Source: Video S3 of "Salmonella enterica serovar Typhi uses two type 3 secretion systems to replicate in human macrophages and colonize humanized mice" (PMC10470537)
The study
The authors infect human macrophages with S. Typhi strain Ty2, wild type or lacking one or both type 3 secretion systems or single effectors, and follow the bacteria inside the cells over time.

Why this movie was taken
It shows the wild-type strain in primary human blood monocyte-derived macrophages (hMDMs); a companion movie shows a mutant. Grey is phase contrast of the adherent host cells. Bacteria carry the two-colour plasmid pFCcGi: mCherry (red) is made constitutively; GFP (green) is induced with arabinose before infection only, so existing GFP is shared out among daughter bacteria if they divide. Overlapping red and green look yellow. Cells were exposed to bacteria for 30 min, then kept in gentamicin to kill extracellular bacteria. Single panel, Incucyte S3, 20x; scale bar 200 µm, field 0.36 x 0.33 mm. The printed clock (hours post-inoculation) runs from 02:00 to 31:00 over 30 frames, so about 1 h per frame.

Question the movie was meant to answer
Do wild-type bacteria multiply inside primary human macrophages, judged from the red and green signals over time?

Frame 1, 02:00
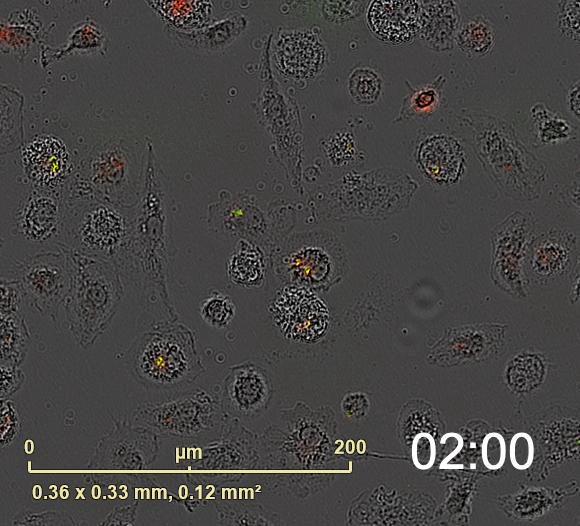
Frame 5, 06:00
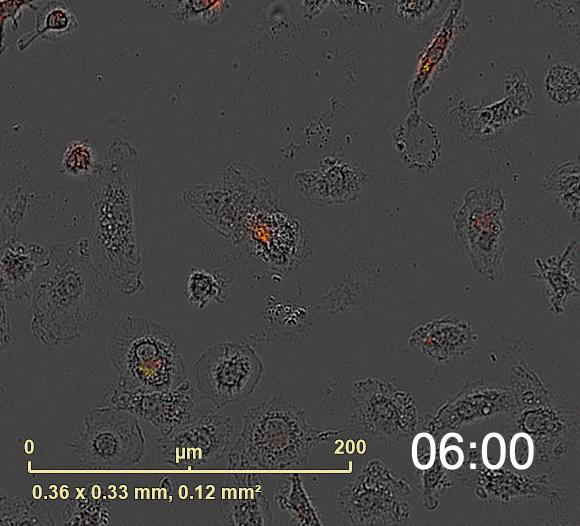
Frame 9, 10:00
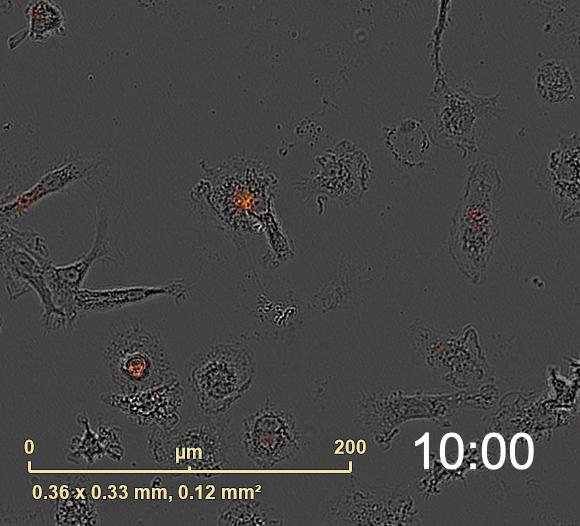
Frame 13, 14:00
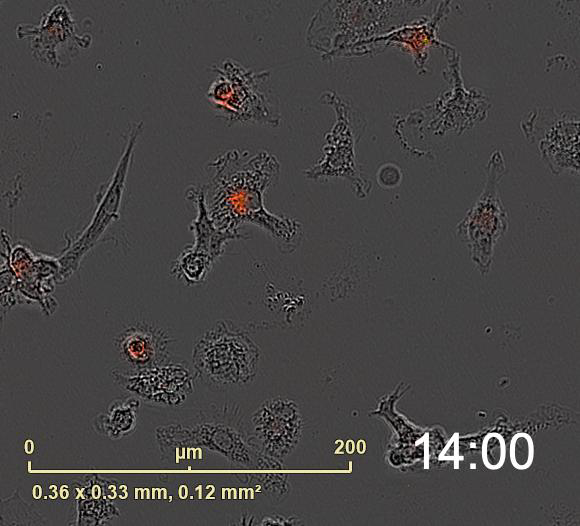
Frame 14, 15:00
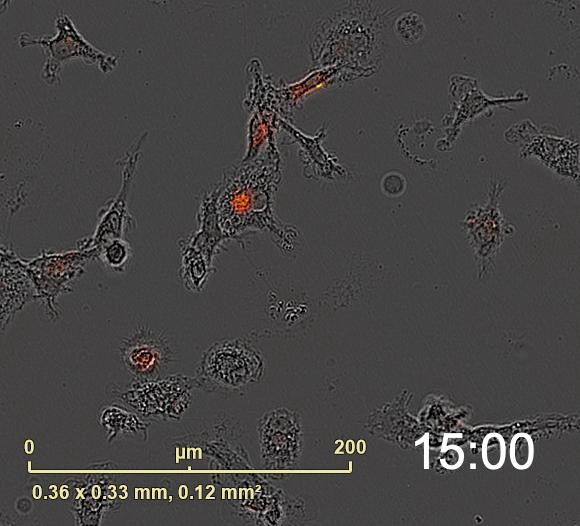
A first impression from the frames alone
A signal-free macrophage merges outlines with the infected host just before the bacteria start to gain mCherry, and the cluster ends up in the broad shared body. Frames: at 5 h (frame 4) a signal-free macrophage lies beside the granular infected cell. At 6 h it is spread flat against it, and the cluster sits at the infected cell's near edge. At 7 h the cluster lies on the junction. By 8-9 h it is in the middle of a broad body, and what remains on the far side is a narrow, signal-free extension. I cannot see the neighbour leave. Inference: the bacteria may have changed host through engulfment, or the two macrophages may have fused, overlapped or simply reshaped. The notes date the mCherry rise from about 6-7 h, so the best growth case in the field may begin with a host merger or change of host. Only one clear nucleus-like oval is seen later, which weakens fusion, and the order of events may be coincidence.

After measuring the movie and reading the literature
Infected macrophage and neighbour overlap; merger unproven
In one cell, a bacteria-free macrophage moves onto an infected one two to four hours before the Salmonella signal starts rising, but a single nucleus-like oval stays beside the bacteria through the overlap, so passing overlap is likelier than fusion or a change of host, though hourly unlabelled images cannot settle it.

The decisive tests are missing. Membranes and nuclei are unlabelled and images are an hour apart, so whether the bacteria changed host cannot be tested directly. Everything below rests on one event.

What is seen: a flat, signal-free macrophage and a granular infected one are separate at 4 h and form one outline in all 7 frames from 5 to 11 h. After correction with static debris, the bacterial cluster shifts about 33 µm towards the neighbour between 5 and 9 h. Its red signal is flat until about 9 h, then rises, with a fitted break at 7-9 h. Contact is first by 2-4 h; an order seen once is not a cause.

My preferred reading is overlap by motile cells. By eye, a nucleus-like oval accompanies the cluster in 12 of 12 frames from 7 to 18 h, and it is the only such oval in 8 of 8 sampled frames from 17 to 31 h. The joint area is smaller than the two cells added together in 7 of 7 frames, a lobe with a sharp edge then parts off, and the isolated host later has about its starting area.

Several measurements go against this. The oval cannot be seen before 7 h, so it is not tied to the original host before contact. At 8 h it lies in a smooth elongated cell with the cluster at or just outside the edge, as a host change might look. At 15 h a second rounded outline appears in the body for one frame. Thin lamellae may escape the area threshold, and the departing lobe may belong partly to a small dark cell. I have lowered my confidence to 0.68.

Is a merger needed for growth? One other wild-type cell gains roughly threefold without merging outlines that I can see, but it touches neighbours or lies in an enlarged footprint in 15 of 28 tracked frames. It speaks against a need for merger, not against an effect of contact. In the double-mutant movie none of 6 tracked clusters rose beyond 1.35-fold, most in joined or large footprints; since that strain does not grow well anyway, this tests nothing about wild type.

An earlier disappearance of a second infected cell beside the host, between 2 and 3 h, could be uptake, but is unproven.

The paper passages and the figures I opened (1, 2, S1, S2) give pooled or fixed-cell data and no contact event. The nearest paper I opened shows contact-dependent transfer of S. Typhimurium between macrophages. What would be new, growth beginning with a host change in S. Typhi, is not shown here.

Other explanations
(a) Change of host by transfer or engulfment: 0.17. For: cluster moves 33 µm towards the neighbour; frame 7 geometry; oval not traceable before contact. Against: oval and cluster move together in frames 6-11; no engulfed body; no red left behind. (b) Fusion: 0.06. For: transient second rounded outline in frame 14. Against: one oval in 8 of 8 later sampled frames; area returns to about the one-cell value. (c) Neighbour lost inside the host: 0.09. Against: no lasting inclusion; lobe separates. (d) Contact, without merger, triggers growth: untested. One comparison exists, the lower-left wild-type cell: red 7179-8305 in frames 1-2 to 27368 in frame 30 (2.81-fold in the independent track) with its own outline by eye, but its footprint was joined or enlarged (>6500 px) in 15 of 28 tracked frames, so it argues against merger as a requirement (1 of 1) and not against contact. (e) Stage jitter exaggerates raw movement but does not create the contact. (f) Earlier event: between frames 1 and 2 a second infected granular cell disappears beneath the host, leaving debris; host red 8673 plus 2374, then 8725, then 12304. Possible uptake, unproven: red did not rise at frame 2 and the field jumped 44 px.

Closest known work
PMC4786427 (opened passages) is nearest: S. Typhimurium and Francisella pass between touching macrophages by a trogocytosis-related process, after which both cells separate. Same: contact as a route to a new host. Differs: transfer shown there; here the red cluster never splits and transfer is not shown. PMC5319838 (opened passages): human macrophages take up dead Mtb-infected cells; host change known, other pathogen, dead hosts. PMC13349091 (opened passages): S. Typhimurium replicates in only some hMDMs in hourly single-cell imaging. PMC9035892 and PMC4509513: abstract openings only. Left as new only if true: growth onset tied to a host change in S. Typhi.

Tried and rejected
Automated ring detection failed, missing even clear ovals; ovals were read by eye, unblinded. First footprint threshold joined debris. Footprints in frames 14-16, 18-20 and 23 join other cells. Green is too variable (757-5010) to date division. Automatic tracks: only 4 in the wild-type movie reached 10 frames; one (16-30) jumps to another cell (ratio 0.40) and is invalid; the third rose 1.45-fold with 9 of 11 frames in large footprints. The footprint cut-off cannot tell a large flat cell from two touching cells. Withdrawn from my first draft: that THP-1 growth occurs in separate cells (many touch, and I did not count them), that the lower-left cell is free of neighbours' influence, and that frame 7 leaves no visible oval.

